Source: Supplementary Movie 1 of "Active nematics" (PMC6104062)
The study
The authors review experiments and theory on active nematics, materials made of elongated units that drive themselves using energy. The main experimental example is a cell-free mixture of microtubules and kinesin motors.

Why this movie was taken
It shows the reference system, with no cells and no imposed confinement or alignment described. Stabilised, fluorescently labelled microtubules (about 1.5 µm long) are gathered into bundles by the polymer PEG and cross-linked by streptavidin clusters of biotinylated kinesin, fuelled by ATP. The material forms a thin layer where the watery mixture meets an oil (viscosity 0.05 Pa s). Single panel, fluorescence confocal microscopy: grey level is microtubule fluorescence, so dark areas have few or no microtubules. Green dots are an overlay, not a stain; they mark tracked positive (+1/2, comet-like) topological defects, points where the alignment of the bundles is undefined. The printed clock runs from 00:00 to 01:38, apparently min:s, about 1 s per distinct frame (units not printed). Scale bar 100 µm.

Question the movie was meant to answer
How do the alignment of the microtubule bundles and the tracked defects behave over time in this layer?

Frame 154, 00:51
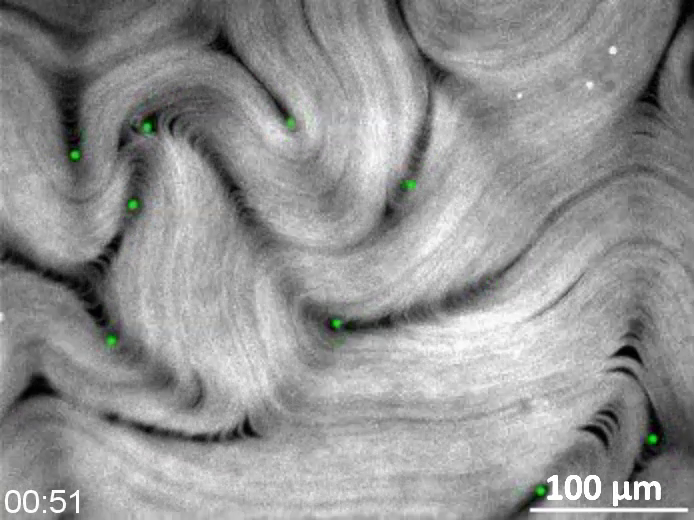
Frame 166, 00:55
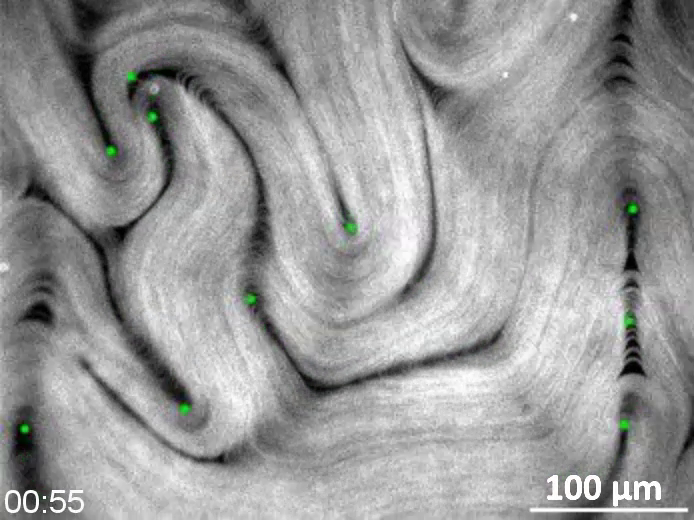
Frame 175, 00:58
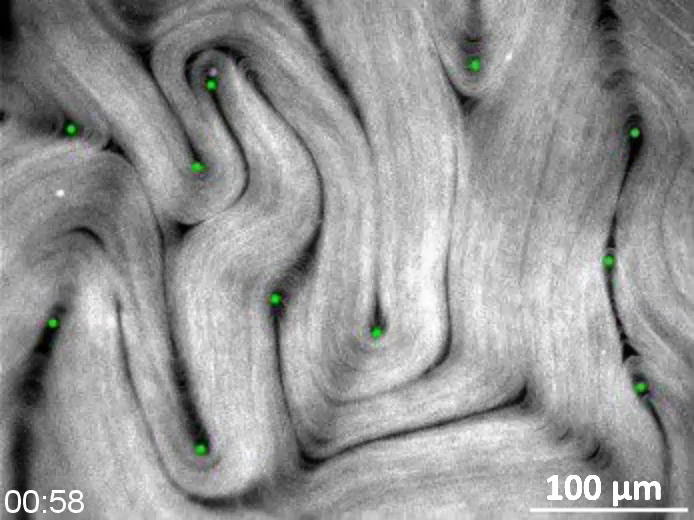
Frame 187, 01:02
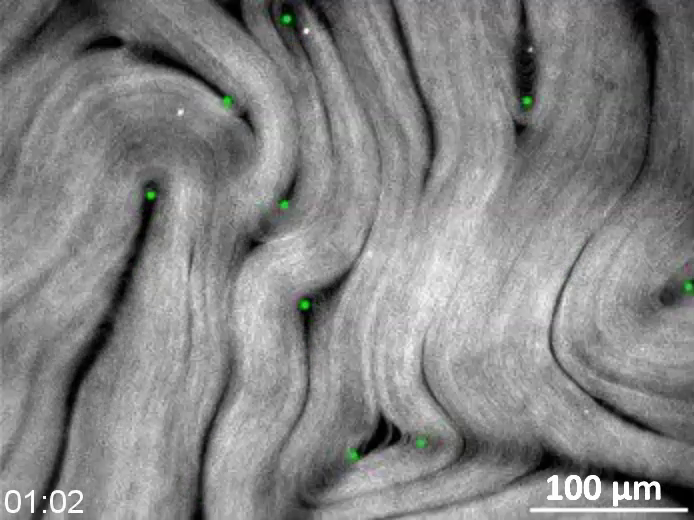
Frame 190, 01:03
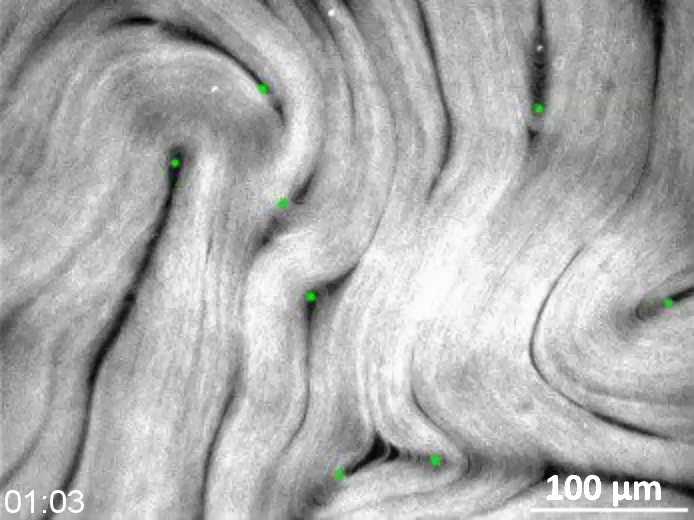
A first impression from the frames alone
A same-facing train of +1/2 defects stays evenly spaced while the whole train stretches. Seen: three marked comets sit along one kink line with two nearly equal gaps. By eye, both gaps grow together from roughly 60 µm at 00:53 to about 70 µm at 00:55 and a little over 80 µm at 00:58. The notes follow the -1/2 corners and annihilations but not this regularity. Inference: the kink wall may select a tear spacing and then stretch almost uniformly, so the train would record local strain. If so, self-propulsion differences between neighbours are small compared with shared stretching. Three comets could be evenly spaced by chance.

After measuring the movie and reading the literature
Three evenly spaced comets on one stretching fold
On one fold of an active microtubule layer, three comet-shaped defects keep roughly equal gaps for about six seconds while the fold stretches, but the two gaps grow at different moments and at least the middle comet moves relative to the material, so the train is not a simple strain gauge.

In this layer of microtubule bundles driven by kinesin, sharp folds (kink walls) tear open. Each tear has a comet-shaped +1/2 tip and a three-cornered -1/2 base. The first reader saw three marked comets on one wall and proposed that their even gaps stretch together and record strain.

The main limit comes first. Whether walls select a tear spacing needs many trains; I recognised one, in the only movie. Of 14 other connected marker triples none was within 10% of even, but those I inspected were not single trains, so they do not test the idea.

The train is real in seven of seven distinct images, about 1 s apart. Its gaps go from 58.5 and 65.3 µm to 84.1 and 83.6 µm and agree to about 10%. They do not grow together: the upper grows 22% while the lower grows 2%, then the lower catches up. The best match, at frame 175, comes when the middle comet has nearly merged with the tear ahead.

Part of the interpretation survives. Crescents and bands inside the wall show steady stretching, and over frames 163-172 the landmark stretch (x1.29) is close to the growth of both gaps (x1.27, x1.24). Image velocimetry also accounts for most gap growth, although its windows include the crack and agreement weakens in larger windows. A synthetic stretch was recovered.

The uniform version fails over the whole episode. Two tears lengthen x2.13 and x3.23 while two bridges end at x0.43 and x0.61. The middle tip moves away from bands in its own tear much faster than those bands separate. Limits on my own reading: bridge shrinkage is not resolved before frame 169, and advance over nearby flow is seen for the middle comet in 4 of 6 intervals but in only 1 of 6 and 1 of 5 for the others. Why the tip moves is untested.

Near-equality can arise by chance in 5-26% of simple nulls, and this event was chosen after viewing. The source review already describes walls as sites of pair creation, with +1/2 defects leaving along them; its figures of this system and its supplement do not show this train. Regulated spacing is known for -1/2 defects at solid boundaries.

Conclusion: sound numbers by eye, a partly right interpretation, and one ordinary case of wall tearing under stretch.

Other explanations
1. Strict reader version, uniform stretch with negligible differences between neighbours (about 7%). For: shared stretch accounts for most gap growth, gaps and landmarks match over f163-172. Against: gaps grow in alternation; x0.43 to x3.23 segment factors; the middle tip leaves its landmarks. PIV agreement is partly circular (windows contain the crack) and falls to r = 0.69 and 0.55 at 38 and 50 px.
2. A selected tear spacing, without uniform stretch (about 10%). For: 7 of 7 images near-equal; regulated wall-defect spacing exists in a related setting. Against: 1 train, and 7 images of it are one event picked after viewing; toy nulls give min/max above 0.9 in 5% (uniform middle marker) to 26% (gaps 50-110 µm). Cannot be decided here.
3. Marker placement artefact (about 3% as the whole cause). For: middle marker doubtful at f175, lowest marker trails a dim band. Against: upper and middle markers sit on clear tear tips earlier. It probably contributes to the exact equality.
4. Repeated frames. Real (3 per image); they reduce the sample to 7 images but do not create the growth.

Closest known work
Nearest opened: PMC6104062, same mechanism of pair creation and separation along walls; no gap measurement within one wall. 
PMC9637202 (opened): microtubule-kinesin nematic at solid boundaries, kymographs of -1/2 wall defects with spacings 51, 112 and 205 µm. Same: spacing along a line. Differs: boundary, -1/2 wall defects, many events.
PMC8791053 (opened): theory; a +1/2 rides on flow it generates, an isolated -1/2 is not self-motile. Differs: isolated defects.
PMC9929493 (search result only): self-propulsion under varying activity.
PMC3499644 and PMC4868449 were not in the open collection, so earlier fracture-line reports are untested.
Left as new: only the measured gaps and landmark stretches of one train.

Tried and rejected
Strict uniform-stretch gauge: rejected over f157-175, but roughly adequate for gaps over f163-172. My own claim that bridges shrink throughout: withdrawn before f169. My own claim that every tip advances through the material: kept for the middle comet only. Second train: none recognised; the search recovers this train in 7 of 7 images but misses unmarked or strongly curved trains. PIV: flank vectors often near zero and bimodal, and the scale bar blocks the lowest marker at f157; synthetic stretch recovered, 182 of 182 vectors within 2 px. Landmarks are intensity troughs on hand-drawn centrelines, and inner bands were matched by counting from the tear base, so identity is assumed.

